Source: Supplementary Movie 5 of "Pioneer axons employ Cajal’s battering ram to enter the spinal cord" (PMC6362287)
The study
The authors film the first (pioneer) sensory axons of dorsal root ganglia (DRG) in living, anaesthetised zebrafish as they grow towards the dorsal root entry zone (DREZ), the place on the edge of the spinal cord where sensory axons meet it. Radial glia form a boundary there. They study growth cone shape and actin.

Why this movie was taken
It is the lesion experiment. At 48 h post fertilization, before the axon had reached the DREZ, a pulsed laser made a focal lesion of about 10–12 µm in the radial glia at the DREZ. Genotype Tg(sox10:lifeact-gfp); Tg(gfap:nsfb-mcherry). Left: Lifeact-GFP, which marks F-actin in sox10-expressing cells, including the DRG; the red circle marks the navigating pioneer axon. Middle: mCherry in radial glia. Right: merge, Lifeact-GFP green, mCherry red. Spinning disk confocal z-stacks, one every 5 min; excerpt of a 24 h recording, printed clock 0 to 595 min. No scale bar is visible.

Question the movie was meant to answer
When the radial glial boundary is lesioned, what do the growth cone and its actin do, and where does the axon go?

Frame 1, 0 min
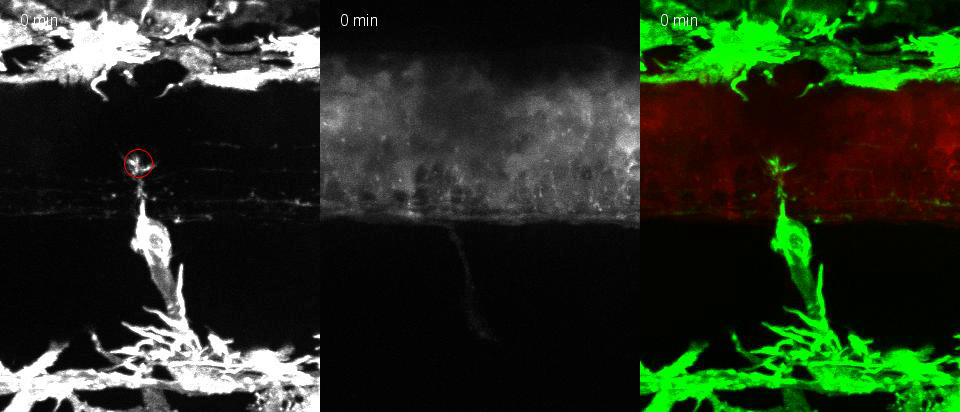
A dorsal root ganglion (DRG) is sending its first sensory axon toward the spinal cord, and the axon is still navigating. The DRG, a bright cell body or tight cluster beside the ventral cord, extends a thin process dorsally to a circled growth cone, where Lifeact-GFP shows F-actin in several short, splayed spikes, probably filopodia. Such a shape suits exploration, whereas a single consolidated actin core would suggest invasion. F-actin is sparser along the shaft. The other sox10-expressing cells above and below the cord are probably neural crest derivatives.

NsfB-mCherry radial glia fill the cord. Their endfeet normally line its surface, and the pioneer must cross this boundary at the DREZ so that touch and other sensory signals can reach central circuits. In other work, pioneers build invasive, actin-rich protrusions there. The growth cone overlaps the glial band, but a projection cannot show whether it lies on the surface or inside.

The lesion tests whether the boundary merely blocks the axon or also provides cues to stop and invade. Glial signal is weaker in a patch dorsal to the growth cone, possibly the lesion, though uneven expression or depth could look similar. One frame cannot show whether the axon is advancing.

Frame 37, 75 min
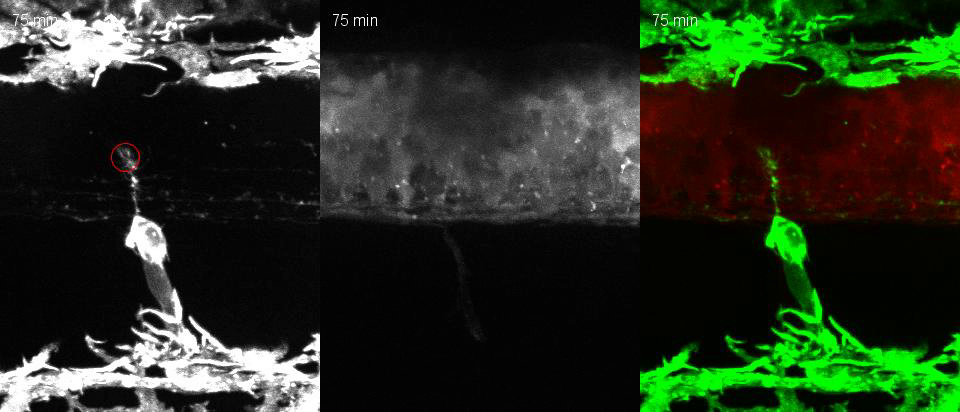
The pioneer axon is still exploring and has made only a small net advance, its tip moving slightly dorsally and to one side along the cord. Its growth cone keeps remodelling. Lifeact-GFP spikes fan out through about 35 min, break into separate spots at 50 min, splay again at 60 min, and by 75 min the tip is narrower and dimmer, with F-actin spots strung along the shaft. Filopodia are probably being built and dismantled repeatedly as the axon samples its surroundings. The last dimming may be one phase of that cycle, or a tip shifting in depth.

F-actin has not gathered into a lasting, compact core at the tip, so nothing here indicates invasion. The DRG stays in place, though the tapered base of its axon shortens early on. The weak glial patch ahead of the axon persists without obvious refilling, which fits a lesion but also stably low expression. The tip has not clearly entered it, so the response to missing glia remains untested.

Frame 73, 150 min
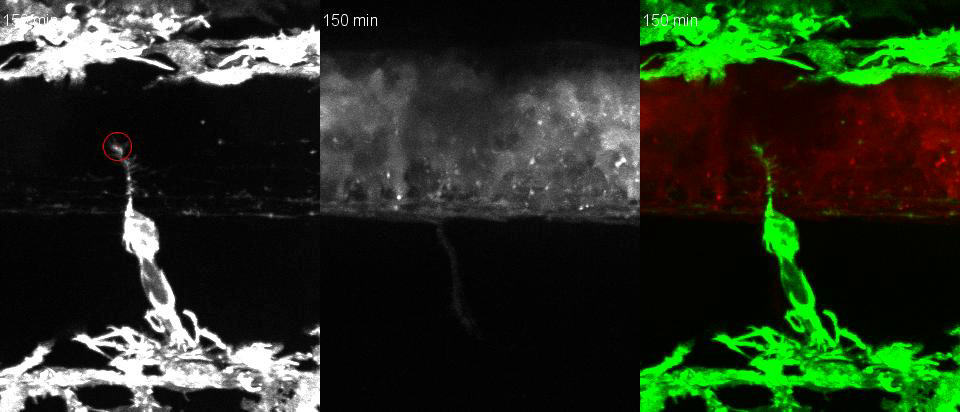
The pioneer axon has kept exploring, its tip gaining only a little dorsal ground and now lying near the ventral margin of the weak glial patch. F-actin in the growth cone keeps reorganising: filopodia-like spikes are splayed at 85 min, Lifeact-GFP gathers into one or two bright spots from about 100 to 125 min, dims at 135 min, then spreads into short spikes around a bright base by 150 min. The transient gathering weakens the idea that any bright focus means invasion; none lasts here. It also supports reading the 75 min dimming as one phase of a cycle.

The base of the axon tapers again from about 125 min, and by 150 min F-actin looks more continuous along the shaft, with fine side spikes. The axon is probably consolidating and still sampling, rather than retracting. NsfB-mCherry shows no clear refilling of the patch. Whether missing glia hold the axon in this state cannot be judged without an unlesioned comparison.

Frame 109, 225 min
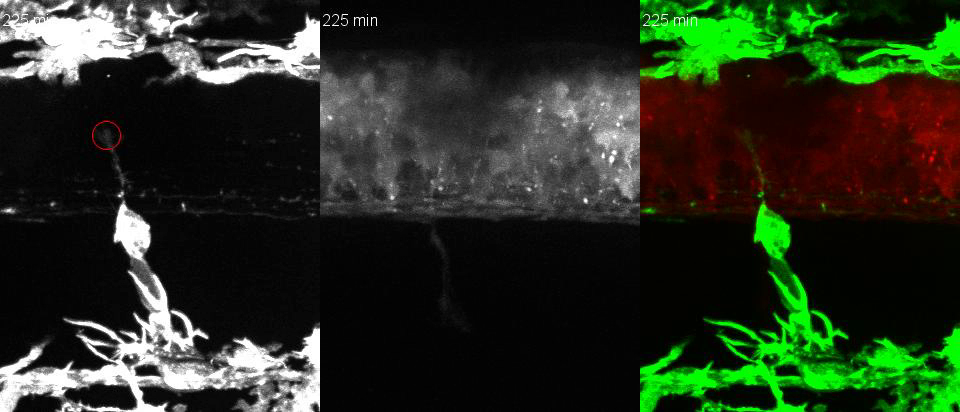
The pioneer axon keeps climbing slowly and is still not building an invasive core. After a brief gathering of F-actin into a bright focus at 175 min, its growth cone opens into a small fan of thin spikes by 200 min, and Lifeact-GFP then fades until the tip is faint and diffuse at 225 min. Much of the tip's sideways shift is shared by the drifting ganglion, but its small dorsal gain is real and brings it just inside the ventral edge of the weak glial patch.

Peak Lifeact-GFP at the tip falls about threefold between 180 and 225 min and this dimming outlasts earlier cycles. Faint neighbouring F-actin processes along the ventral cord keep their brightness, so bleaching is an unlikely cause. Filopodial actin may be turning over without being concentrated, or the tip may be moving deeper. The shaft remains as a thin continuous line, arguing against retraction.

NsfB-mCherry shows no refilling of the patch. Just ventral to the DRG, an elongated sox10-expressing cell lies along a faint mCherry process, probably a motor root; its F-actin-rich borders open from a loop into a fork, suggesting that it is remodelling its contacts there.

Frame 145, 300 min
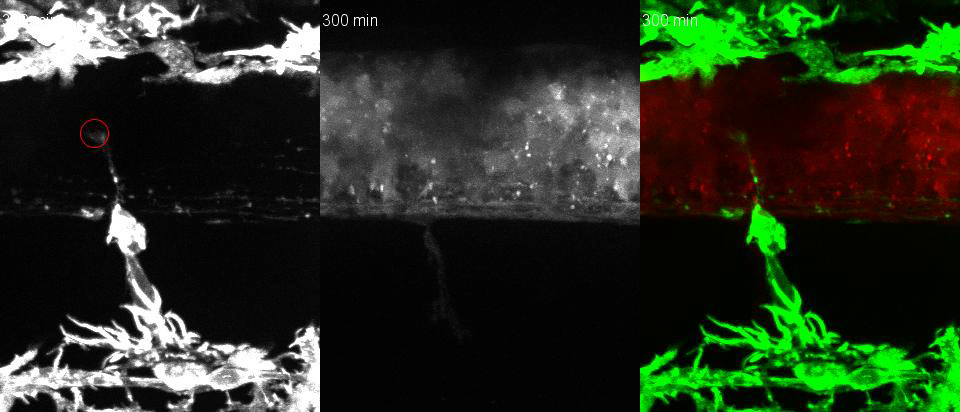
The pioneer axon has finished its dorsal climb, and its tip now spreads sideways along the cord. In unlesioned zebrafish, pioneers also stop climbing before they enter at the dorsolateral cord (PMC5397050), so this halt is what arrival at the DREZ would look like and need not be a failure. The growth cone stays faint and diffuse throughout, just inside the ventral edge of the weak glial patch; between a third and a half of its apparent sideways shift is shared by the drifting ganglion. Lifeact-GFP becomes beaded along the shaft, with a bright spot near the base from about 275 min, so F-actin is still detectable there while the tip shows no compact core. The axon is probably either waiting at the boundary or already passing the lesion without that core; a tip moving deeper would also look dim. The persistent link to the DRG argues against collapse.

Meanwhile, an F-actin-rich sox10-expressing structure travels along the ventral cord, nearing the DRG by 300 min. Its steady, directed movement suggests another growth cone or a migrating oligodendrocyte-lineage cell, so motility nearby is intact and general phototoxicity is a less likely cause of the dim tip. NsfB-mCherry still shows no clear refilling of the patch.

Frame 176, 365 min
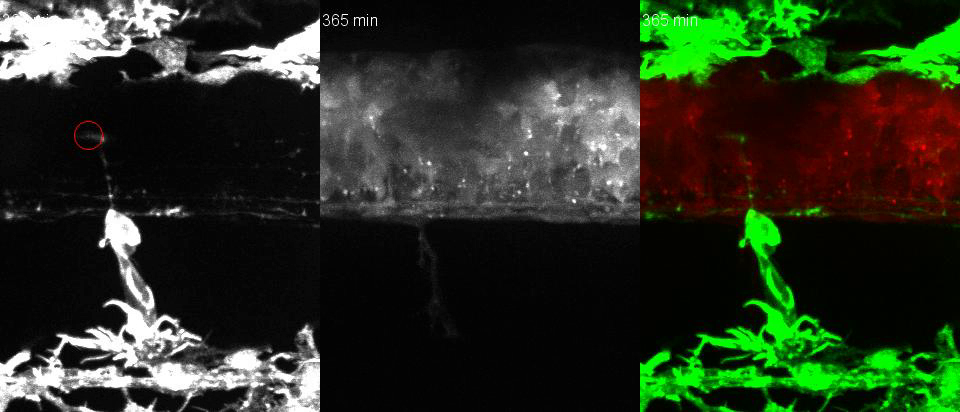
The pioneer axon has swapped diffuse sampling for a definite turn along the cord's long axis. The faint fan at its tip flattens by about 325 min, and Lifeact-GFP then marks a short, thin process lying nearly at a right angle to the shaft, clearest from 345 to 360 min. By 365 min there is a small F-actin spot at the bend. The ganglion-to-bend distance barely changes, so the axon is redirecting rather than advancing dorsally, and this first arm points away from the middle of the weak glial patch. One protrusion has probably been stabilised along a longitudinal path. Axons that have entered at the DREZ also run lengthwise, so the turn is compatible with entry, although a projection cannot separate that from growth along the surface. No lasting actin core preceded the turn.

F-actin spots on the shaft come and go, so the basal accumulation was temporary. The travelling sox10-expressing structure passes the DRG and continues along the ventral cord, confirming directed motility. NsfB-mCherry shows no clear refilling of the patch.

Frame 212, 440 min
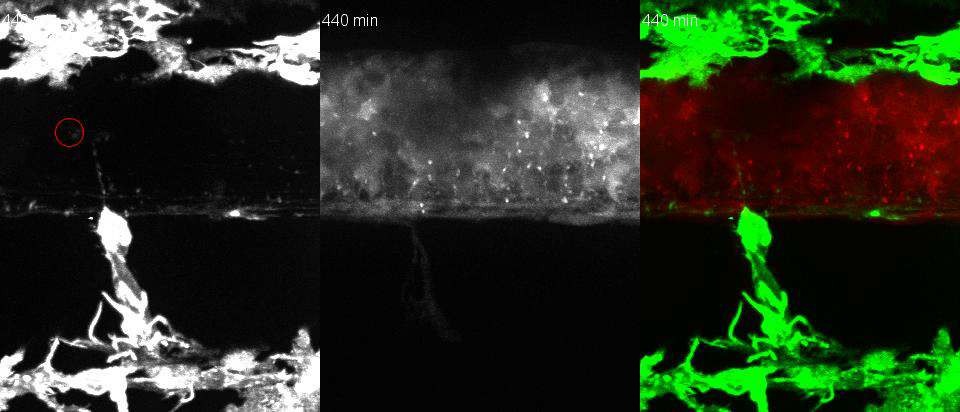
The pioneer axon bifurcates, sending a second arm along the cord in the direction opposite to its first. A faint stub leaves the far side of the bend at about 375 min, and by 385 min two arms spread from the top of the shaft, making a T that persists faintly to 440 min. In zebrafish, DRG pioneers extend, invade and then bifurcate in the spinal cord (PMC12885379), so this shape suggests that the axon has probably entered. The projection cannot show depth, and growth along the surface remains possible.

The first arm reaches out, fades and reaches again, near 385 min and near 425 min; dorsal gain is negligible. Lifeact-GFP in both arms is faint and scattered, so the axon splits without a concentrated actin core. The second arm runs through dim glia in the ventral part of the weak NsfB-mCherry patch, which shows no clear refilling.

The travelling sox10-expressing structure gives a contrast: its F-actin is bright and compact around a quick advance between 400 and 415 min, after which it slows. Actin can therefore still concentrate in nearby cells.

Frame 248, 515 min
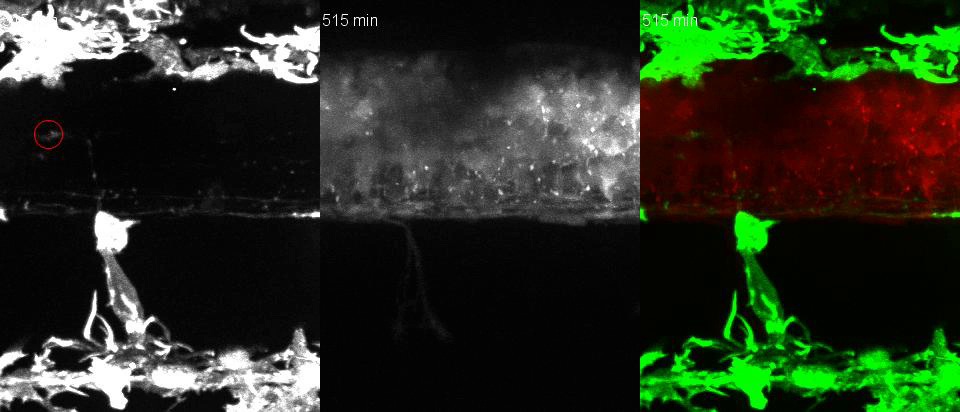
The bifurcated pioneer axon pauses, then its first arm resumes growing lengthwise along the cord and F-actin at that tip becomes conspicuous again. Both arms are barely detectable from about 445 to 480 min; the second is glimpsed again at 490 min and is not visible at 515 min, so its actin has probably thinned out, though retraction is possible. The first arm's tip brightens from about 490 min into a small focus by 500 min and is a slightly spread cluster at 515 min, moving forward meanwhile; only about a fifth of that shift is shared tissue drift, and dorsal gain is absent. This gathering comes after the turn and accompanies forward growth, so it probably reflects renewed protrusion by a growth cone rather than a core for entry. The shaft stays thin and faint but traceable, while the weak NsfB-mCherry patch shows no clear refilling.

From about 495 min another faint process nears the shaft from the side at a more ventral level, perhaps a neighbour's axon. The travelling sox10-expressing structure moves on to the field edge, trailing a thin F-actin process. The cell along the motor root loses much of its thick fork, exposing a dimmer, flatter body, probably as it spreads along the root. The DRG sends out short protrusions, one prominent by 515 min.

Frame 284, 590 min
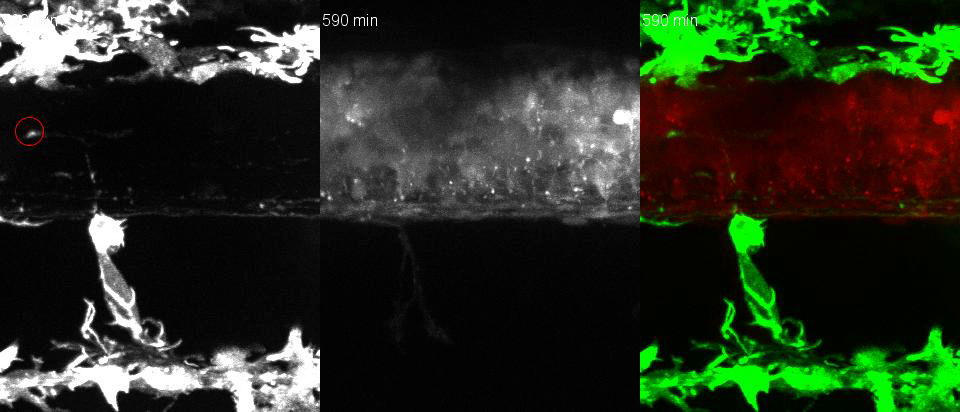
The pioneer axon keeps both arms of its T, and the second is now longer than when it first appeared. Lifeact-GFP marks this opposite arm again from about 530 min, along the ventral part of the weak glial patch, and by 560 min it extends roughly half as far again from the shaft as it did near 400 min. Its return to the same path from the bend makes a branch of this axon likelier than a neighbour's axon crossing there, although its link across the bend is faint. The first arm moves ahead mainly before 540 min and afterwards largely holds its distance from the shaft. Its F-actin stretches into a streak at 525 min, weakens by 540 min, reappears as a small spot, and is brightest and most compact at 590 min. This fits repeated protrusion by a growth cone already extending along the cord; a focus this late cannot have driven the turn or the branching.

A separate process, at a more ventral level, approaches the shaft from the side, fades, and lies close to it by 580 to 590 min. It could belong to a neighbouring neuron or a glial cell.

NsfB-mCherry shows no convincing refilling. The ganglion's prominent protrusion retracts and others form, while the motor-root cell reorganises its F-actin into a longer, continuous border, so both remain active.

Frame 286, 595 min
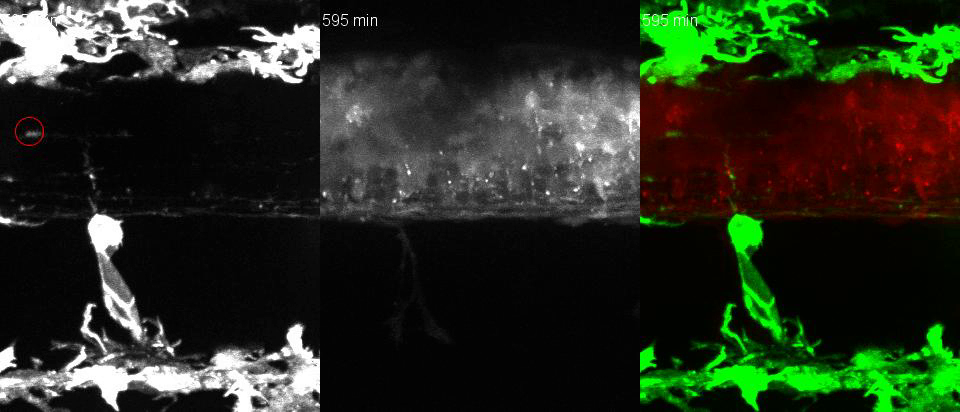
The bright F-actin focus at the tip of the pioneer's first arm weakens within five minutes, so it was another brief protrusive phase. Lifeact-GFP is now a dimmer, short row of spots lying lengthwise, and the tip has not measurably advanced. The shaft remains traceable as a beaded line and the opposite arm persists, so the axon ends the excerpt as a T and is not collapsing.

Over the whole excerpt, the axon climbed slowly, stopped at one dorsal level, turned, and split into two arms along the cord without ever holding a compact actin core. A T-shaped central arbor is what pioneers form after entering the cord, so the axon has probably entered. That fits the idea that the core is needed to breach an intact glial boundary and can be dispensed with where the boundary is opened. Depth is unresolved in this projection, so entry is inferred and not seen. The weak NsfB-mCherry patch remains unfilled.

The motor-root cell's F-actin border and the curled processes at its ventral end still change shape, so local actin dynamics continue.

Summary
A DRG pioneer axon climbs along the spinal cord edge, where radial glia normally form the boundary it must cross. Until about 225 min it gains dorsal ground slowly while its growth cone builds and dismantles F-actin-rich, filopodia-like spikes. From about 205 min Lifeact-GFP at the tip is faint; neighbouring F-actin processes do not fade, so bleaching is an unlikely cause. The dorsal climb ends at about 225 min. By 325 min the tip turns nearly at a right angle, and from 375 to 385 min a second arm leaves the bend in the opposite direction, making a T. Both arms fade, then recover: the first grows in steps until about 540 min, and the second is visible again from about 530 min and longer. F-actin foci come and go (100–125, 175, 500–515, 590 min), none lasting; the last two are at the tip of an arm already growing along the cord.

The weak NsfB-mCherry patch never refills while glia around it hold or gain signal. It looks broader than a 10–12 µm lesion, so it may partly reflect uneven expression or depth.

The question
After the lesion, the growth cone keeps remodelling its actin but forms no lasting compact core before it turns and splits. In the authors' companion movies of unlesioned animals, a compact core sits at the tip for more than two hours before the two arms grow out. Here the axon still makes both arms. Frames at 0 and 150 min show exploration, 365 min the turn, 385 min the T, and 595 min both arms.

The axon therefore probably entered through the opened boundary without the invasive core, which is also how the authors describe it. A study using the same type of lesion found that axons enter sooner, after about 1.9 h against 6.2 h (PMC9207214). Together this argues that the core serves to breach intact glia, and against glia being needed as a cue to enter. Limits: depth is not shown, the lesion site is not marked, this is one axon, and 5 min sampling could miss brief cores.

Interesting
The two arms do not appear together: the first is flat along the cord by 325 min, the second emerges about 50 min later. Branching may be sequential, perhaps because one protrusion is stabilised first. Confidence is moderate, since faint F-actin could hide an earlier second arm; labelling single DRG neurons and imaging in depth would decide.

The mCherry-positive process leaving the ventral cord is single at 0 and 150 min, forks near its far end by about 170 min, and has a second fork close to the cord by 365 min. A similar process forks in an unlesioned companion movie, so the lesion need not cause it. It may be a motor axon carrying reporter inherited from radial progenitors, or a glial process. The forking is fairly certain, the identity is not; a motor neuron reporter and laser cutting would test it.

A sox10-expressing structure travels along the ventral cord, passes the DRG by 365 min and reaches the field edge by about 500 min. It could be an oligodendrocyte-lineage cell or a growth cone. Oligodendrocyte progenitors can be drawn to the DREZ after such lesions (PMC9207214), but this one stays ventral and passes by. Motion is clear, identity uncertain; a nuclear marker with an olig2 reporter would distinguish them.

